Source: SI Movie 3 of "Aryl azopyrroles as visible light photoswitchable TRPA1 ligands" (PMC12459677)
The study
The authors make aryl azopyrroles, small molecules whose shape can be switched by light, and test them in living zebrafish larvae with a light-induced motion assay. One of these compounds is called TRPswitch-C.

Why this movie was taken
It compares stimulation wavelengths. Wild-type larvae, 3 days post fertilization in this assay, are placed three to a well in a 96-well plate and kept for 1 h in the dark with 1% DMSO (control, top row) or 20 µM TRPswitch-C (bottom row). Columns are stimulation at 390 nm (left), 440 nm (centre) and 475 nm (right). Each of the six circles is one well, imaged in greyscale on an inverted microscope; there is no fluorescent marker. The assay uses three 1 s light pulses per well; a coloured box between the two wells of a column marks when the light is on. Printed clocks run from 0 to about 42.9 s, roughly 0.11 s per distinct image. Scale bars 1000 µm.

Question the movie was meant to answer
Do the larvae's movements change with light stimulation, and does this depend on the treatment and the wavelength?

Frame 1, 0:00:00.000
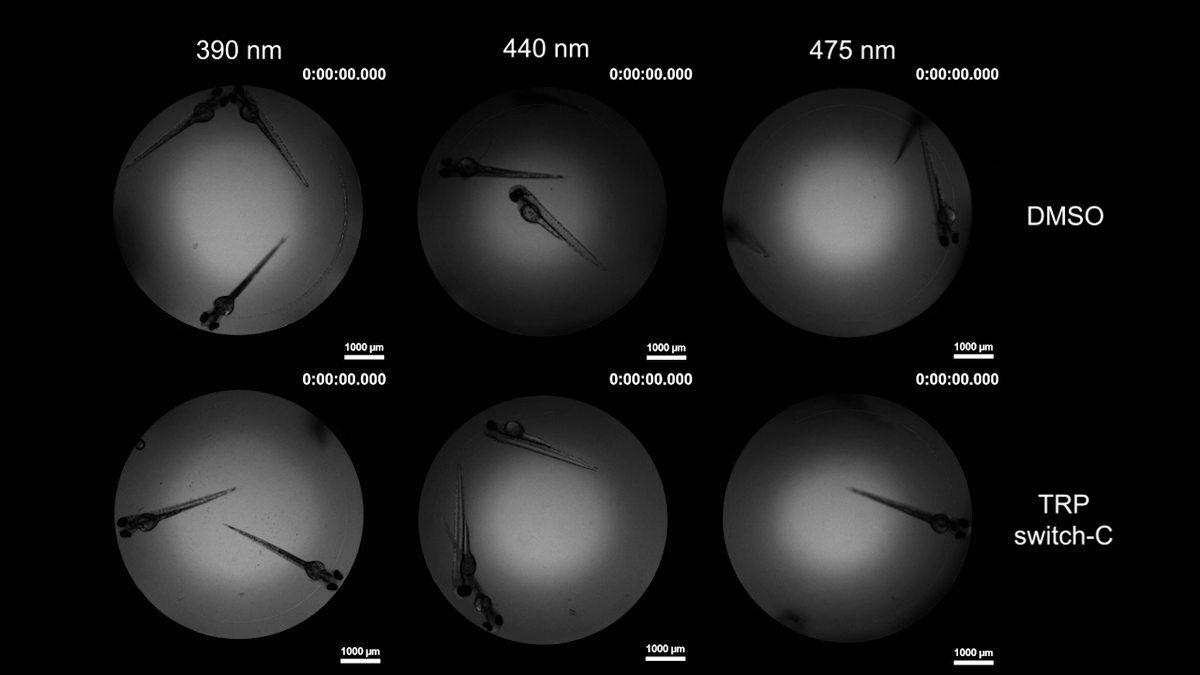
The system is the touch-and-escape circuit of 3-day-old zebrafish larvae. Trigeminal neurons in the head and Rohon-Beard neurons in the trunk and tail send bare endings into the skin. They excite hindbrain and spinal interneurons, which drive motor neurons so that the muscle blocks on the two sides contract alternately and bend the tail. In other work, zebrafish sensory neurons of these classes carry Trpa1b, a cation channel that depolarizes them on noxious stimulation, and related azo photoswitches make that channel light-sensitive. TRPswitch-C, by its name, probably acts there too: light would change its shape, open the channel and turn a pulse into a swim command. The three wavelengths probe which light switches it effectively; the DMSO larvae reveal any response of their own, through eyes, deep-brain photoreceptors or direct violet-light irritation.

No light box is on, so this is the unstimulated baseline. Larvae in both rows lie with straight or barely curved trunks, as expected with no motor burst under way, and the treated ones show no obvious deformity. Pigmented eyes and a large remaining yolk fit their age; several lie along the well wall, some out of focus. One frame cannot prove stillness, so spontaneous movement before the first pulse will be the reference.

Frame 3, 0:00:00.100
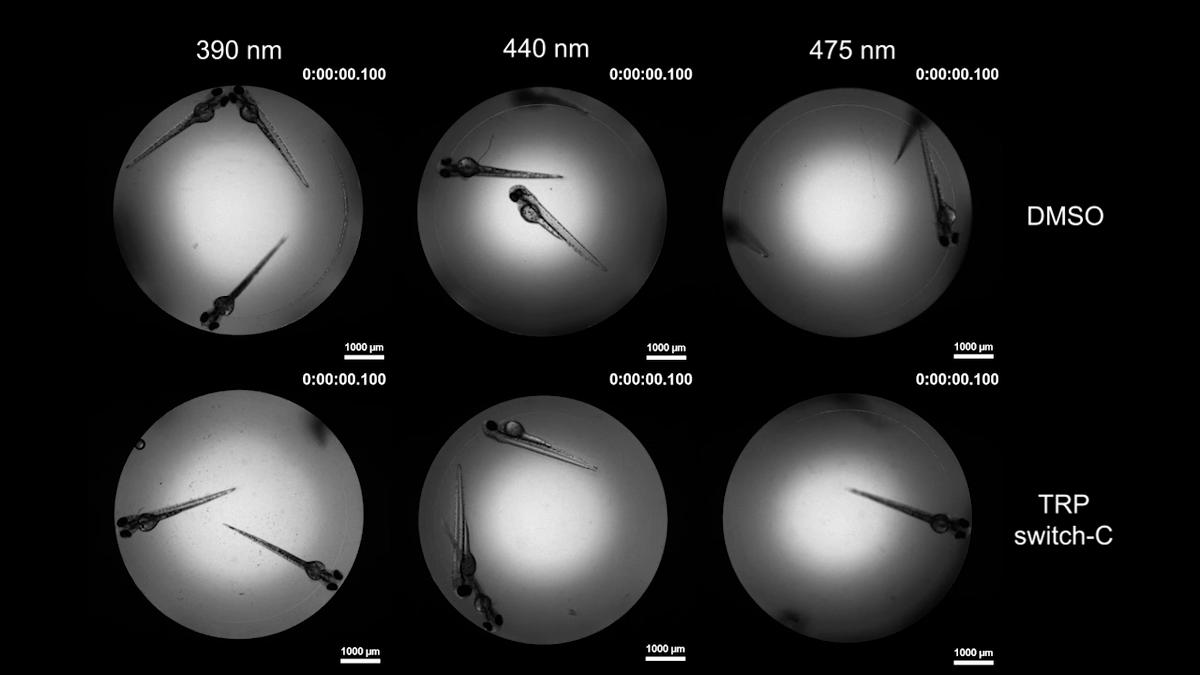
The larvae's motor circuits stay quiet in both rows: every larva that can be made out keeps the same position and trunk curvature over this 0.1 s. In other work, an escape bend in zebrafish larvae takes about 10 ms and a swim cycle a few tens of milliseconds, so a burst under way would probably have moved a tail or shifted a body. The treated larvae are as still as the controls, so there is no sign yet that TRPswitch-C drives the sensory neurons without stimulation, though so short a window cannot exclude occasional spontaneous bouts.

All six wells brighten together with no light box on, so this is most likely the imaging lamp or camera exposure settling rather than a stimulation pulse. If the lamp itself did brighten, responses through the eyes or deep-brain photoreceptors could come later, since these are usually slower than 0.1 s.

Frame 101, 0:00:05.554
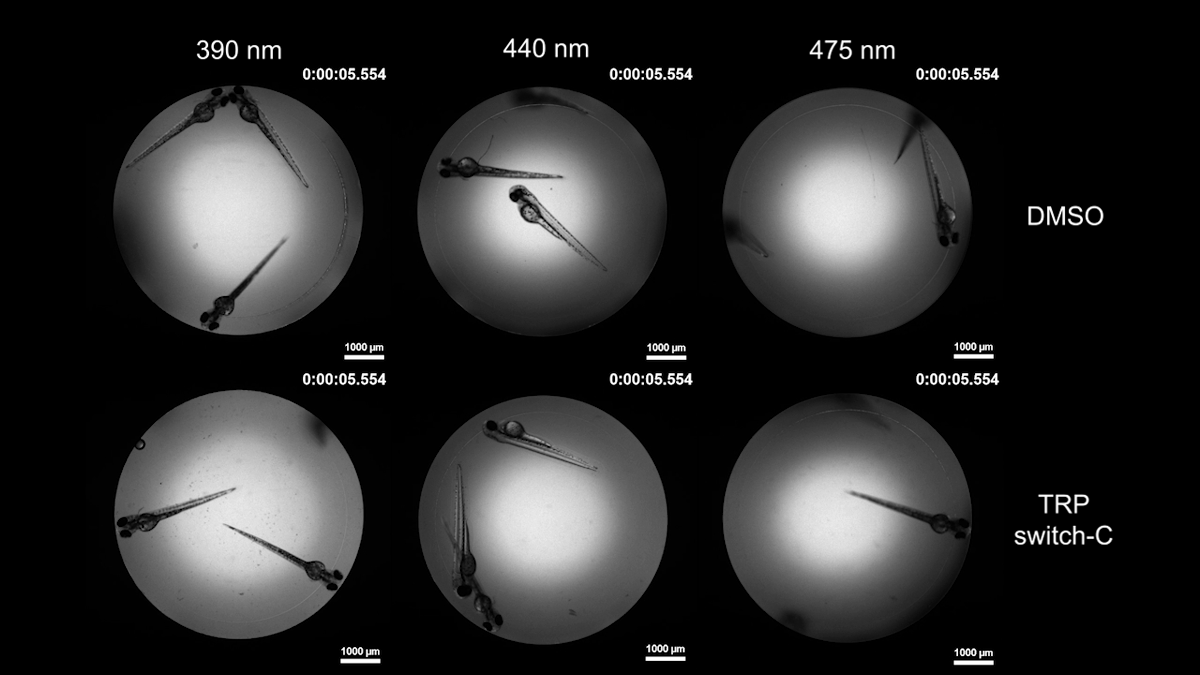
Five and a half seconds of unstimulated baseline have now passed, and the motor circuits of nearly all larvae stay silent. In five of the six wells, both DMSO and treated, the larvae hold their positions and trunk curvature with no light box on.

The exception is the TRPswitch-C well assigned to 475 nm. The sharply seen larva swings its tail tip by about 0.2 mm from 0.1 to 0.8 s, drifts back over about 2 s, and repeats the swing from 3.3 s, while its head remains at the wall. Its straight trunk pivots as one piece. The tail of an out-of-focus larva at the rim shifts abruptly near 1.0, 3.2 and 4.1 s, and the second swing starts within 0.1 s of the shift at 3.2 s. The neighbour is therefore probably making weak spontaneous tail movements, and the water it stirs rocks the sharp larva passively.

Because the other treated larvae are still under the same kind of imaging light, neither the compound alone nor that lamp appears to drive the sensory neurons strongly. A response in this 475 nm well must exceed this small background movement.

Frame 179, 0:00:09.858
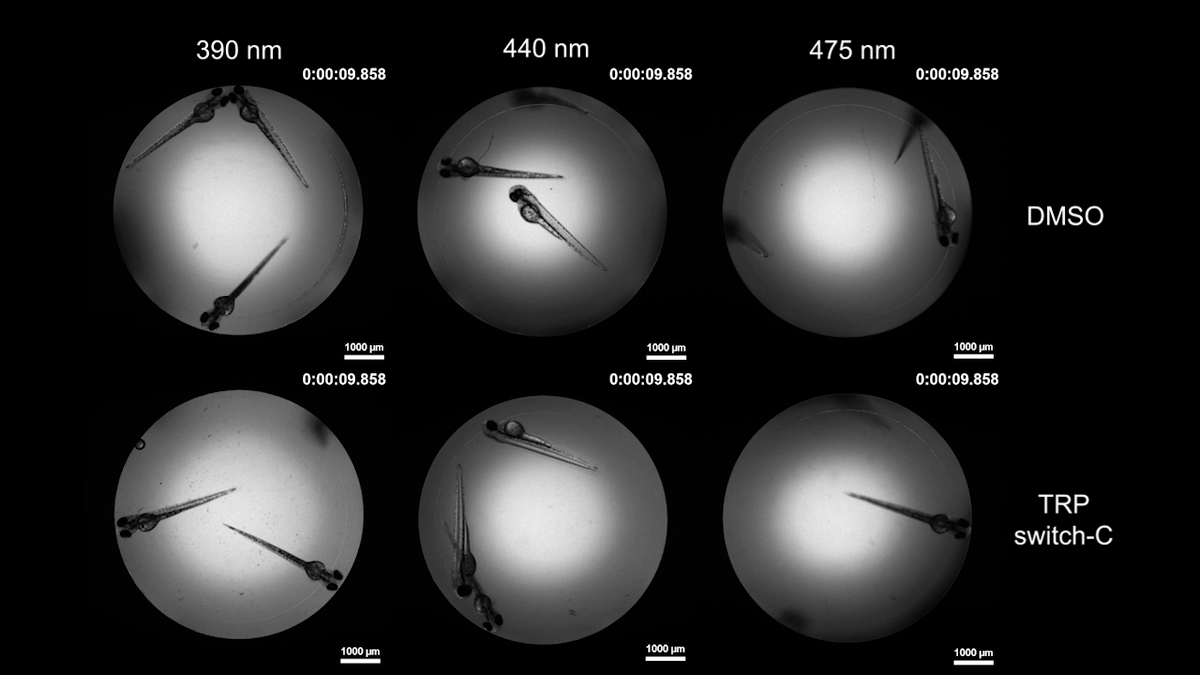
The escape circuits remain unrecruited for another 4.3 s without a light box. All visible larvae in the DMSO wells and in the 390 and 440 nm TRPswitch-C wells keep their positions and trunk curvature, so roughly 10 s of baseline now contains no obvious swim bout or escape in those five wells.

The sharply seen TRPswitch-C larva awaiting 475 nm is again the exception. Its tail tip swings sideways by about 0.15 mm from 6.4 to 7.0 s, returns slowly, and repeats from 8.6 to 9.1 s. The trunk stays almost straight and pivots near the head at the wall. Alternating muscle contraction would be expected to bend the trunk, so this is more likely passive rocking. Each swing starts within about 0.1 s of a tail shift in the out-of-focus larva at the rim, which supports that neighbour as the source: its spinal circuit is probably producing a weak spontaneous flick every 2–3 s. Because the other treated wells stay still, the compound in its unstimulated state is an unlikely general cause. The same rocking can be expected to continue by chance during a pulse, so it must not be counted as a light response.

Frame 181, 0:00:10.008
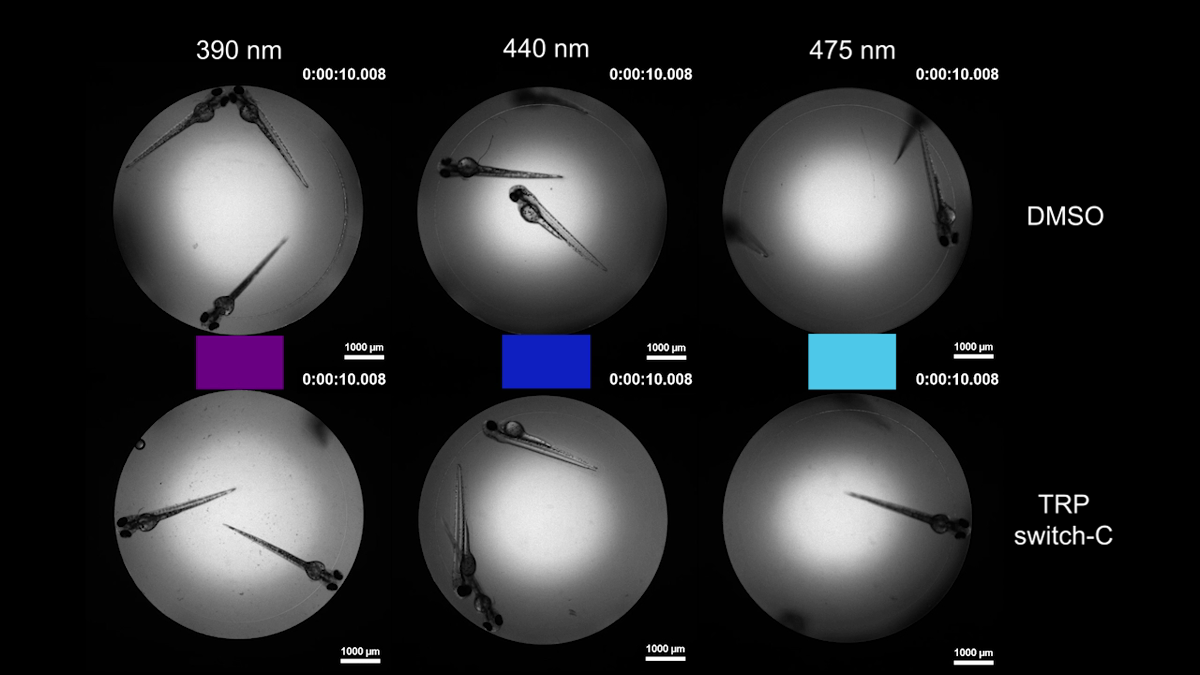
The first stimulus reaches the sensory endings in this interval, but no motor circuit has answered yet. The light boxes come on in all three columns, while the larvae, DMSO or TRPswitch-C, keep the positions and trunk curvature they had 0.15 s earlier. The treated 475 nm larva, whose tail had been swinging, is nearly still and only finishing its slow return.

This does not argue against a drug effect. Some stimulation light reaches the camera, since both 390 nm wells brighten by about 2% and the other wells by less than 1%, so the box marks real light that has been on for at most about 0.15 s. A single azo molecule isomerizes within picoseconds, but converting enough of them depends on light dose. Enough Trpa1b channels, the presumed target, must then open to bring sensory neurons to threshold before the hindbrain and spinal cord can launch a bend. So little light time has passed that the stillness cannot exclude a startle to light onset in either row, including the DMSO larvae at 390 nm.

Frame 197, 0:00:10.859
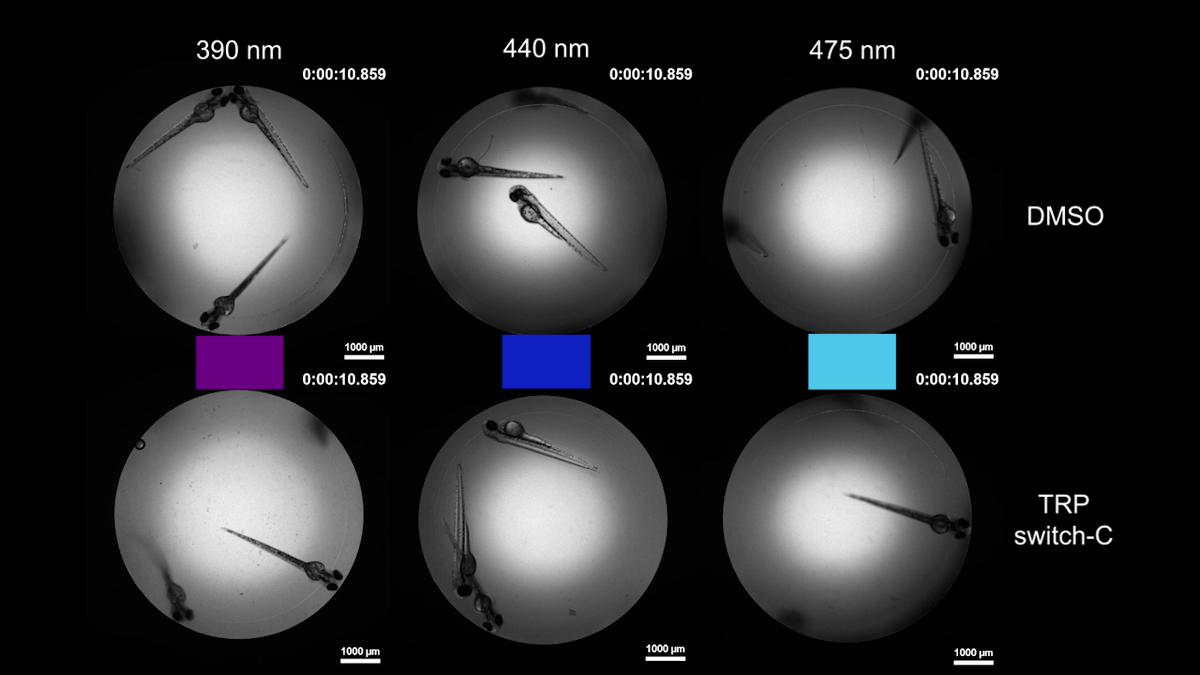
The first motor burst comes from one larva in the 390 nm TRPswitch-C well. It is still at 10.54 s. By 10.65 s it is a motion-blurred, curled shape that has left its resting place, and by 10.86 s its head lies about 2.7 mm away and points roughly 90° from its first heading. Its tail is still blurred, so swimming probably continues. Strong one-sided contraction followed by alternating tail beats would produce such a turn and displacement.

The delay of roughly 0.5–0.8 s from light onset is too long for a fast startle. It fits the gradual build-up of the active isomer and opening of Trpa1b, the presumed target, until sensory neurons recruit the swim circuit. A 390 nm DMSO larva is not entirely quiet: near 10.2 s it bends its tail by about 0.1 mm and straightens it again within about 0.2 s, while its head stays at the wall. This may be a weak direct response to violet light or a spontaneous flick; either way it is far smaller than the treated larva's swim. The treated 440 nm larvae remain still, and the treated 475 nm larva only begins another of its small baseline tail swings, so any wavelength difference is only preliminary.

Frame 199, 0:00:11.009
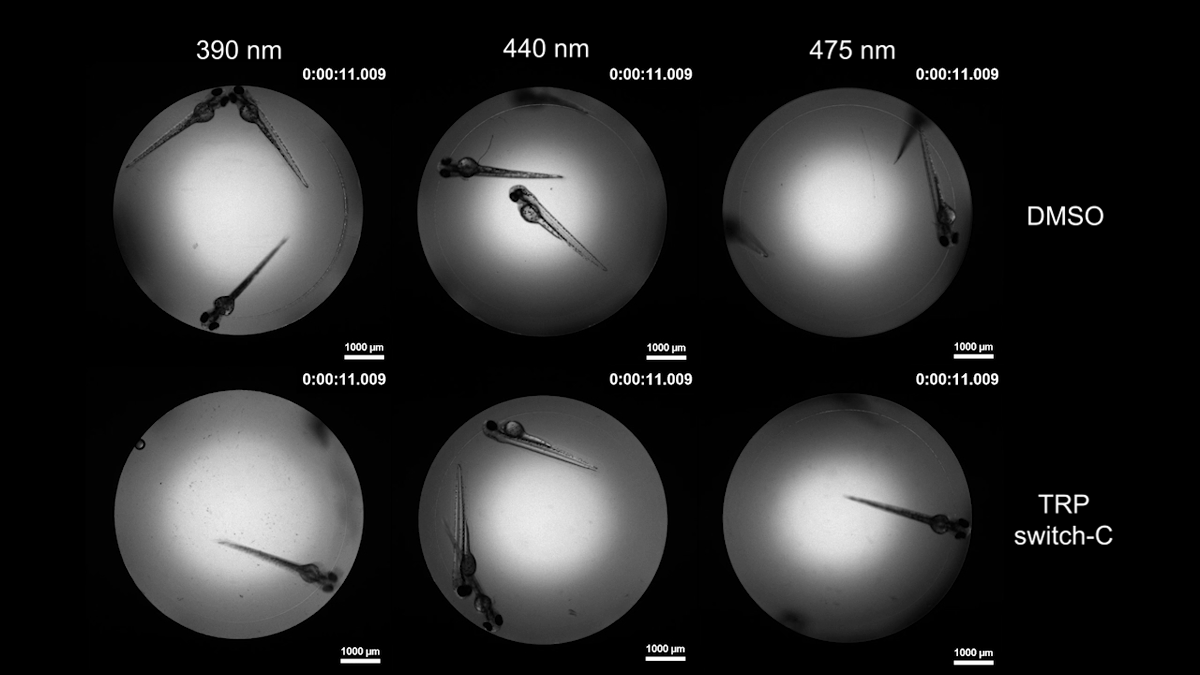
The motor burst in the 390 nm TRPswitch-C well outlasts or nearly outlasts the pulse. The larva that had curled and turned has swum out of its last position within 0.15 s, and no sharp body replaces it. A new faint shadow at the opposite rim may be this larva out of focus; if so, it covered almost 5 mm at about 30 mm/s, a plausible speed for a vigorous burst. Such sustained swimming would need repeated left-right contractions driven by the spinal circuit, perhaps fed by continuing sensory input.

Its sharply seen neighbour pivots about 5° with a straight trunk, more likely rocked by the wake than swimming.

The light boxes have now gone off. The DMSO larvae and the treated 440 nm larvae have not visibly moved in this interval. The sharp treated 475 nm larva continues a tail swing of about 0.1 mm that matches its swings before any light in size, straight-trunked form and rhythm, so it is not evidence of a response. The first pulse has so far given one clear swim, at 390 nm with compound. Delayed responses remain possible, and one larva cannot establish wavelength dependence.

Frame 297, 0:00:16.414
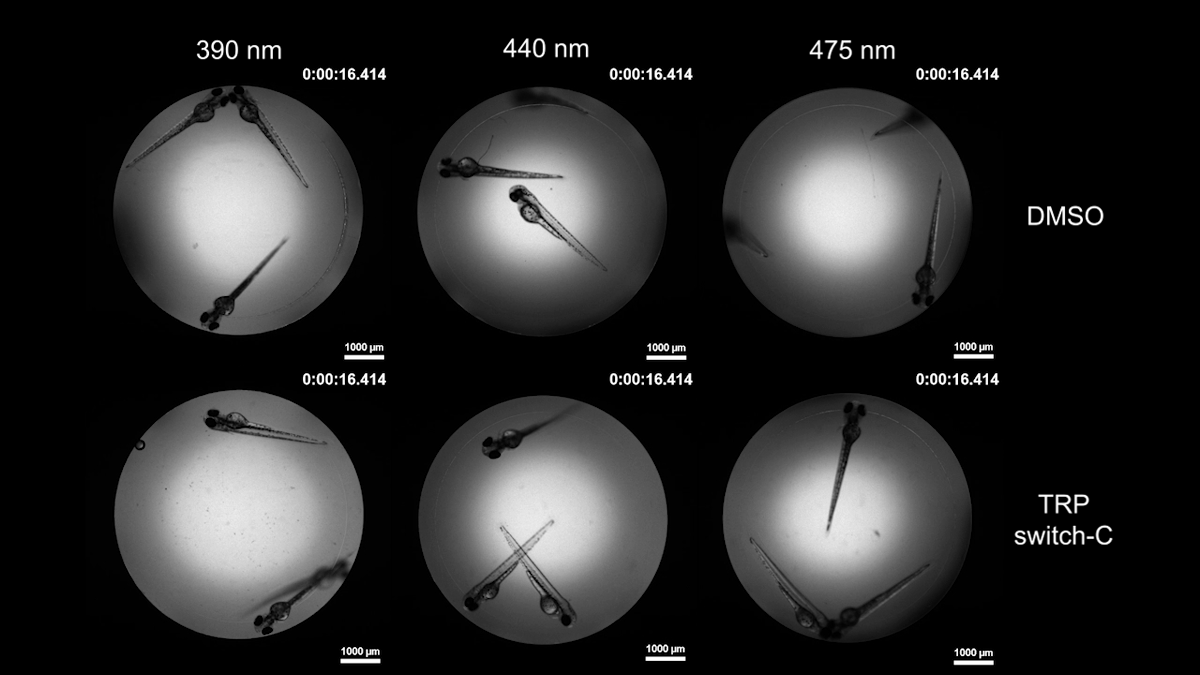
The swim circuits of TRPswitch-C larvae are now recruited in all three wells, and this activity outlasts the light. In the 390 nm well the larvae keep changing place, often motion-blurred, until about 15.5 s. In the 440 nm well the first larvae start by 11.45 s, about 0.4 s after light-off, and all have left their resting places by 11.7 s. The 475 nm well follows by 11.8 s, when an out-of-focus larva leaves its place at the rim. The sharp 475 nm larva starts its own bout later: larger pivots come from 12.9 s and it has left by 13.4 s. By about 15.7 s most treated larvae have settled in new positions, so the response is not limited to 390 nm; latency may differ instead.

Swimming after the pulse suggests that the light-made isomer persists in the dark and keeps Trpa1b, the presumed target, open, or that the circuits sustain their own firing. Channel desensitization could end it. Weaker absorption at longer wavelengths might explain the later onsets, but one larva jostling its neighbours, and individual thresholds, could too.

DMSO larvae keep their places at 390 and 440 nm. At 475 nm two shift between 14.5 and 15.5 s, the sharp one by about 1.6 mm, probably a spontaneous bout.

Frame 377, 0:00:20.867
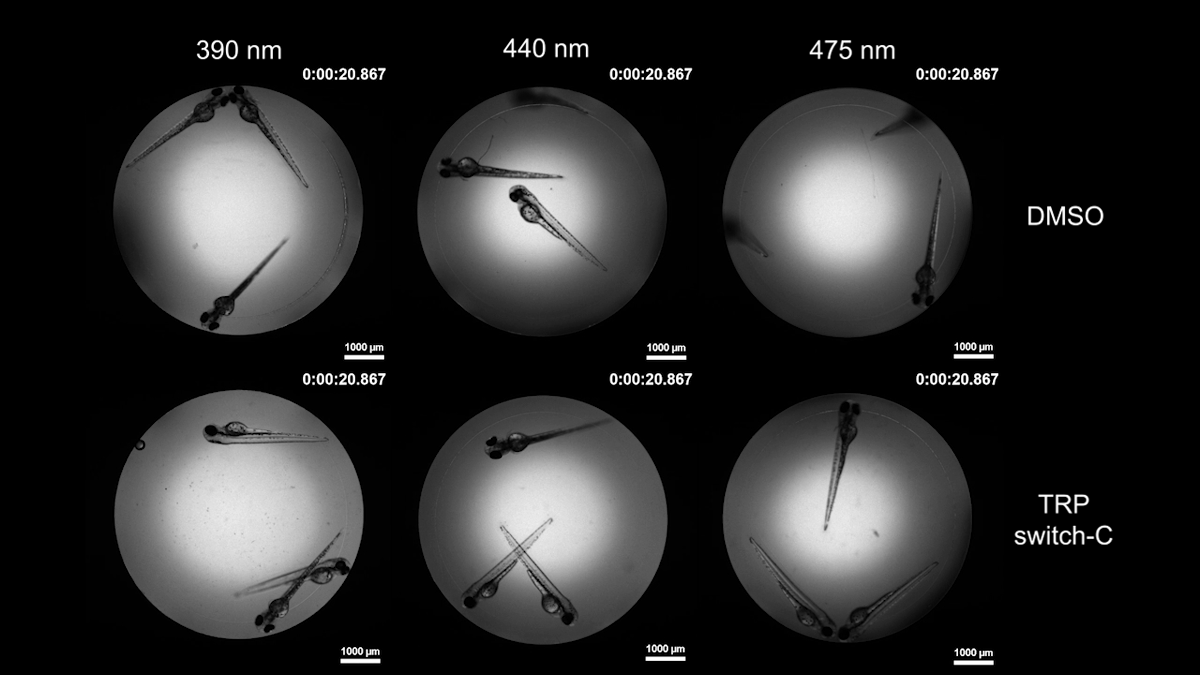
The swim circuits of the TRPswitch-C larvae have fallen quiet again, and what movement remains looks mostly like bodies settling. In the 390 nm well one larva rolls without bending until its two eyes overlap in side view, by about 18.7 s, while another sharpens from a blur, as if sinking into the focal plane. At 3 days zebrafish usually lack an inflated swim bladder, so they sink and tip onto their sides once tail beats stop.

One treated larva in each of the 440 and 475 nm wells drifts or pivots slightly with a nearly straight trunk, probably also passively. The DMSO larvae hold their places, including the 475 nm larva that moved earlier.

The response to the first pulse was therefore temporary. Loss of the active isomer, desensitization of Trpa1b, the presumed target, or adaptation in the swim circuit could each end it, and stillness alone cannot separate them. A renewed response to the next pulse would show that the pathway remains excitable.

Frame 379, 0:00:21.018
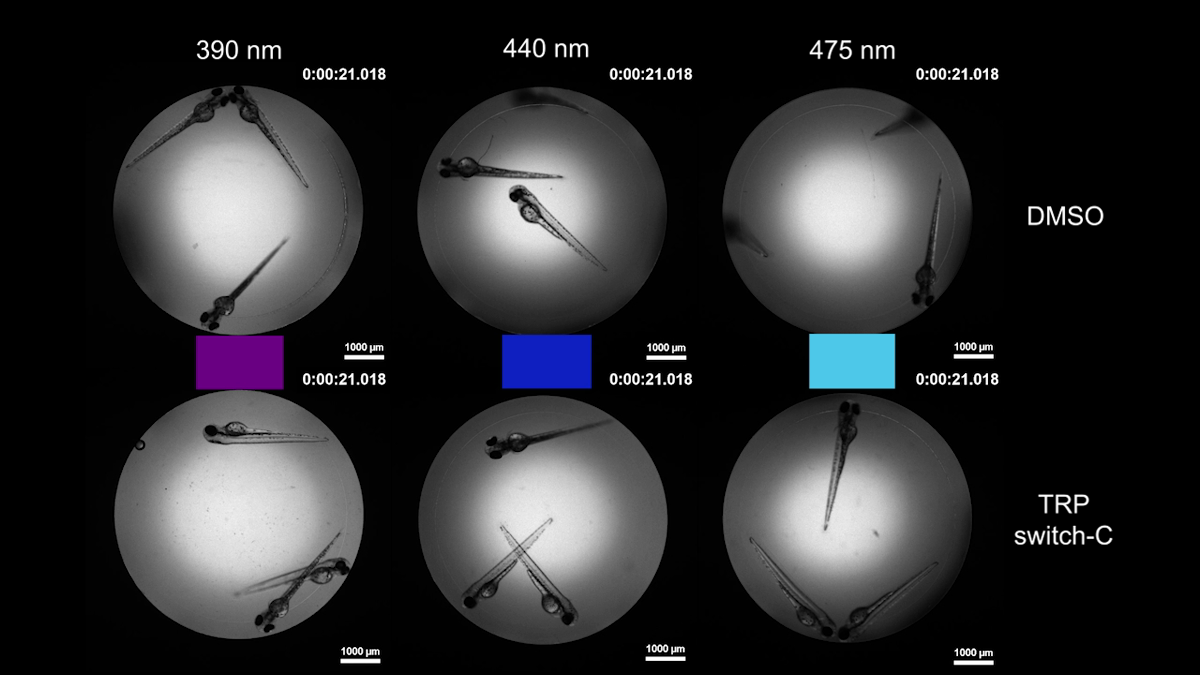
The second pulse now reaches larvae whose swim circuits are at rest, and none has answered yet. The light boxes come on in all three columns about 11 s after the first onset, while every larva, DMSO or TRPswitch-C, keeps its position and trunk curvature. Because the light has been on for at most 0.15 s, this silence matches the first pulse, when even the fastest treated swimmer needed roughly 0.5–0.8 s. It cannot exclude a slightly slower reaction to light itself, since the small DMSO tail flick at 390 nm came about 0.2 s after the first onset.

The pulse tests what ended the first response. If active isomer lingers just below threshold, the sensory neurons should fire sooner this time. If Trpa1b, the presumed target, is still desensitized, or the swim circuit has adapted, responses should be weaker or later. All three larvae can now be seen in each treated well, so responders can be counted more reliably than after the first pulse.

